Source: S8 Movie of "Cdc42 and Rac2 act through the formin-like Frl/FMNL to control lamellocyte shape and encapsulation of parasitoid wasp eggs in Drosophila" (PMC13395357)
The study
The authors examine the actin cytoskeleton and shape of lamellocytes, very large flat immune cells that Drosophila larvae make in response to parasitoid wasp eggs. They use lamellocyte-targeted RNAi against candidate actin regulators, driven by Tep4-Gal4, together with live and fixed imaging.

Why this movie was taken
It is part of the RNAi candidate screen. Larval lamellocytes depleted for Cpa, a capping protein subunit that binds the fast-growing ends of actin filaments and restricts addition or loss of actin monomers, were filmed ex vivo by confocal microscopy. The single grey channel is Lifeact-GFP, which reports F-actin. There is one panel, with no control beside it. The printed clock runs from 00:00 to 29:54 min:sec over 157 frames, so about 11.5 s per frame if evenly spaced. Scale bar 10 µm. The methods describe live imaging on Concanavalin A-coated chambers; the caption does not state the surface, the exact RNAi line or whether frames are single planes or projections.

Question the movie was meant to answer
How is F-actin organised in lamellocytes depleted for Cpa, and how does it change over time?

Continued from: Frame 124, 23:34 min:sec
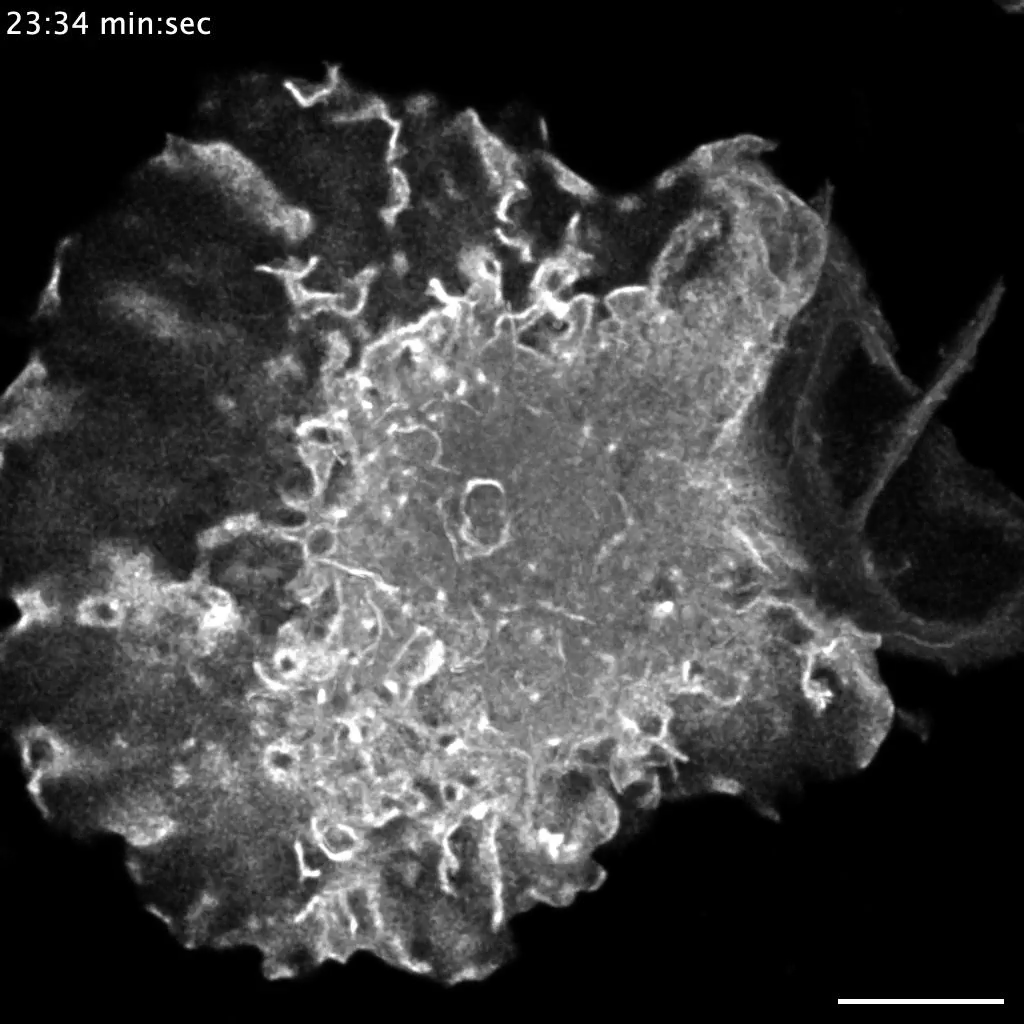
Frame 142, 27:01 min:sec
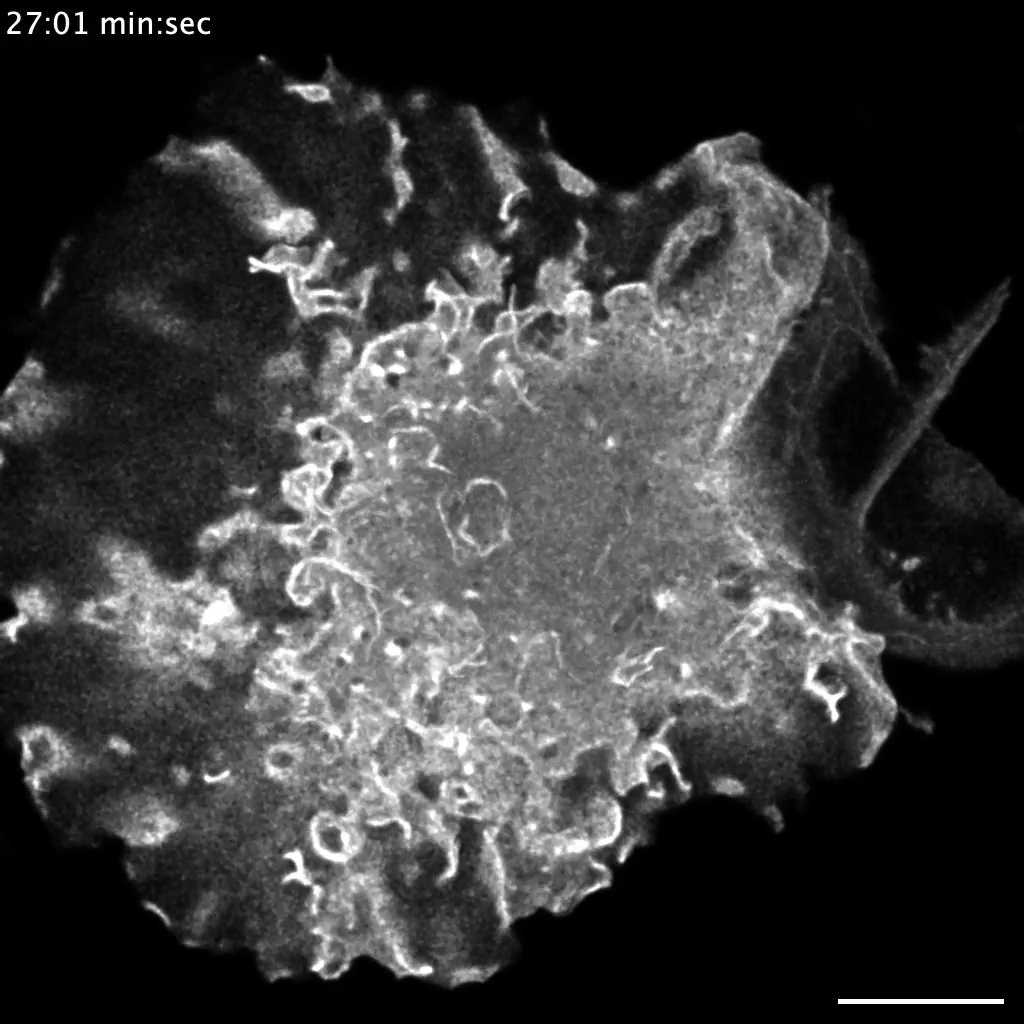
The lamellocyte now joins a rounded border lobe and a straight actin bundle into one hook, while its outer margin moves only slightly. At 24:43 a small lobe already sits at the root of the bundle that had lengthened inward. The rim of this lobe brightens by 25:06–25:18 and becomes continuous with the thickening bundle, giving an open hook with a head about 2–3 µm wide through 27:01, by which time the shaft bows slightly. Loops can therefore be assembled from separate parts, not only by curling one bundle. New polymerisation along the lobe, crosslinking to the bundle or contraction could do this; Lifeact cannot separate these.

Near the margin, the ring that has reappeared at one site since about 09:00 opens into a spiral at 24:43, then is closed and thicker by 25:18 and persists at nearly 3 µm. By contrast, a paired bundle in the bundle-rich region compacts at 24:09 and largely breaks up by 25:18.

The central ring stays in place; its base brightens between about 24:09 and 25:50, then dims, and its cap thins, again suggesting coat turnover around a stable structure. In the dimmer adjoining cell, short spikes appear along an inner edge around 25:52, so its actin is dynamic too.

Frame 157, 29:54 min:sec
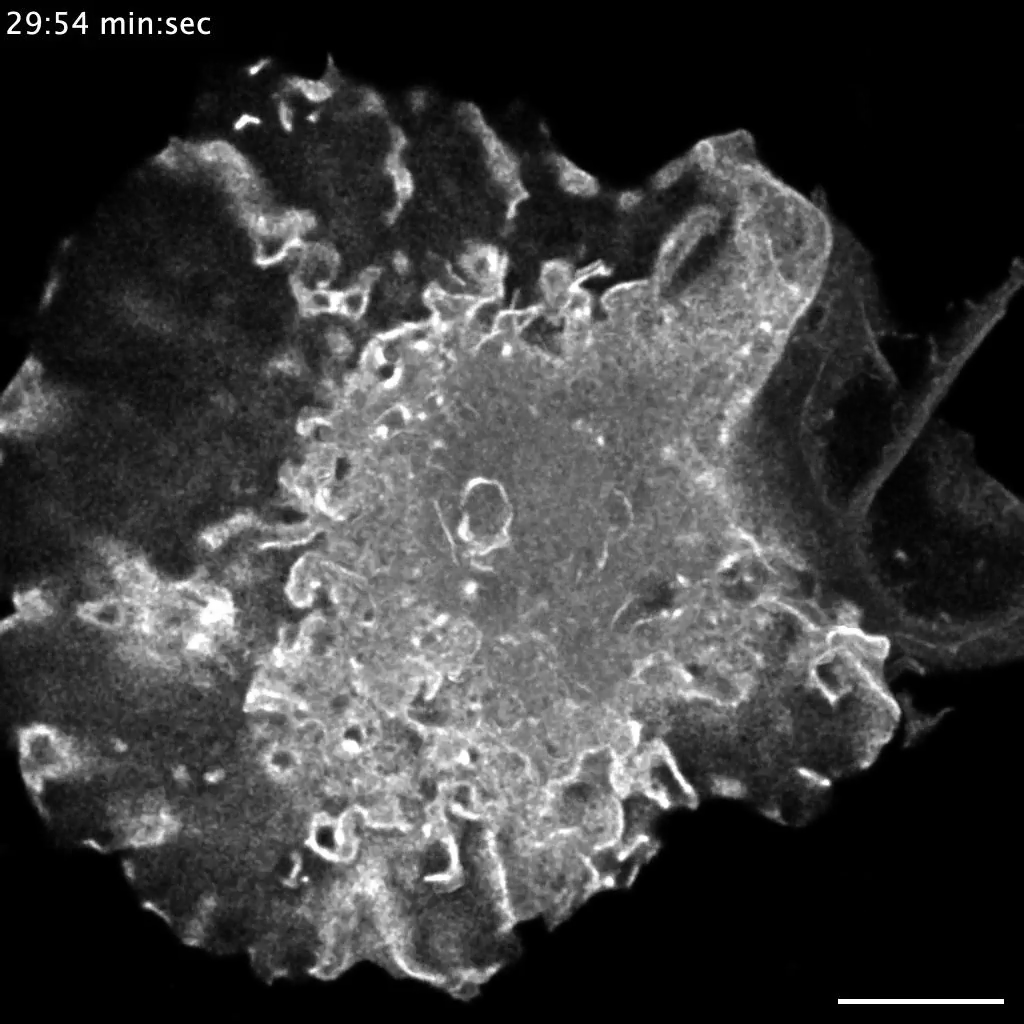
The lamellocyte ends the half hour about 11% more spread than it began and still rebuilding its F-actin, with no sign of its bundles reaching a fixed arrangement. A bundle projecting from the bundle-rich region toward the margin, already curved at its tip, lengthens by 28:56 and sharpens into an L-shaped hook by 29:54. Its neighbour, the roughly 3 µm ring, stays closed through 28:56 but now continues into a curved cable, so loops and cables can interconvert or join. The border hook persists while its inward tail fades.

In the smooth meshwork, one loop disappears by about 28:22, while a finer loop forms by 28:56, at the site where curved bundles have come and gone before, and opens into a curved remnant. The central ring remains, brightening at its base, still consistent with a coat around a stable structure.

Overall, this Cpa-depleted cell assembles abundant curled bundles and rings yet dismantles most of them, and a few sites rebuild theirs repeatedly. Its actin-rich region has shrunk by about a fifth while the margin advanced, so the added area is thin, actin-poor sheet. Continued growth at poorly capped barbed ends, plus crosslinking or contraction, could explain the curled bundles, but attributing them to Cpa loss needs controls.

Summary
A lamellocyte spreads as a thin sheet supported by F-actin, whose filaments grow mainly at barbed ends that capping protein normally blocks. In this Cpa-depleted cell, already about 50 µm across at 00:00, Lifeact-GFP shows a fine central meshwork, a border crowded with curved bundles and rings, and an actin-poor peripheral sheet. For half an hour the cell rebuilt this actin within minutes while its margin crept outward, adding about 11% to the spread area in view by 29:54. Over the same time the actin-rich region shrank by about a fifth and the sheet beside it lost roughly half of its diffuse actin, with the sharpest retreat between about 19:33 and 23:34. Most loops formed, opened into cables and broke up over one to several minutes, but some lasted or recurred: an isolated ring stayed closed through 18:58 and was frayed by 20:19, and a 2–3 µm ring near the margin closed by 10:32, then opened and re-formed at the same site until the end. Compact foci gathered and dispersed, most strikingly between 20:53 and 23:00. A border lobe and a straight bundle merged into a hook at 24:43–27:01. One central ring stayed throughout.

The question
The movie answers this partly. It shows clearly that F-actin in this Cpa-depleted lamellocyte is uneven, with a smooth central meshwork, a border of curled bundles, rings and short spikes, and a sparse sheet carrying isolated patches (00:00, 16:29, 29:54). It also shows that most of these assemblies are dynamic, since loops and cables differ between 07:28, 16:29 and 23:34. It does not show what Cpa normally does: one cell, without a matched control or a measure of knockdown, cannot separate the effect of depletion from normal variation or ex vivo conditions. The same paper's S3 Movie gives a loose comparison: spread hopTum-l lamellocytes not described as Cpa-depleted have more even F-actin, yet also contain many small dark holes and, after several hours, a few bright rings. Holes and rings are therefore probably not unique to Cpa loss, although the dense border of curled bundles is not obvious there; resolution and timing differ. In other cells the outcome of losing capping protein depends on cell type, with filopodia in melanoma cells and stress fibres in fibroblasts (PMC10047565). Lifeact also cannot reveal barbed-end growth or filament length.

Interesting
1. The central ring lasts all 30 minutes while its bright parts shift, and a thin second arc flanks it. It could be a turning-over actin coat around a vacuole or internalised material. Its persistence is certain, its identity a guess. The marginal ring and a curved bundle in the smooth meshwork also return to fixed sites. Membrane and endolysosomal markers, z-stacks and photobleaching of the rings would test this.

2. The peripheral sheet loses diffuse actin and its rim fragments, yet the cell keeps spreading. Adhesion may hold the sheet while actin is lost or redistributed inward, and the advance may need only sparse rim actin. I am confident of both changes: bleaching alone should also dim the centre, which stays similar, though sinking of the sheet out of focus could contribute to its dimming. A membrane marker, an adhesion marker and volumetric imaging, alongside controls, would test this.

3. Hooks arise by joining a lobe to a bundle or by sharpening of an already curved bundle, and rings open into cables. Growth against an anchor could buckle bundles, or myosin or crosslinkers could bend and join them. The shape changes are clear, the mechanism uncertain. Myosin imaging, acute myosin or formin inhibition and single-molecule actin tracking could separate these.

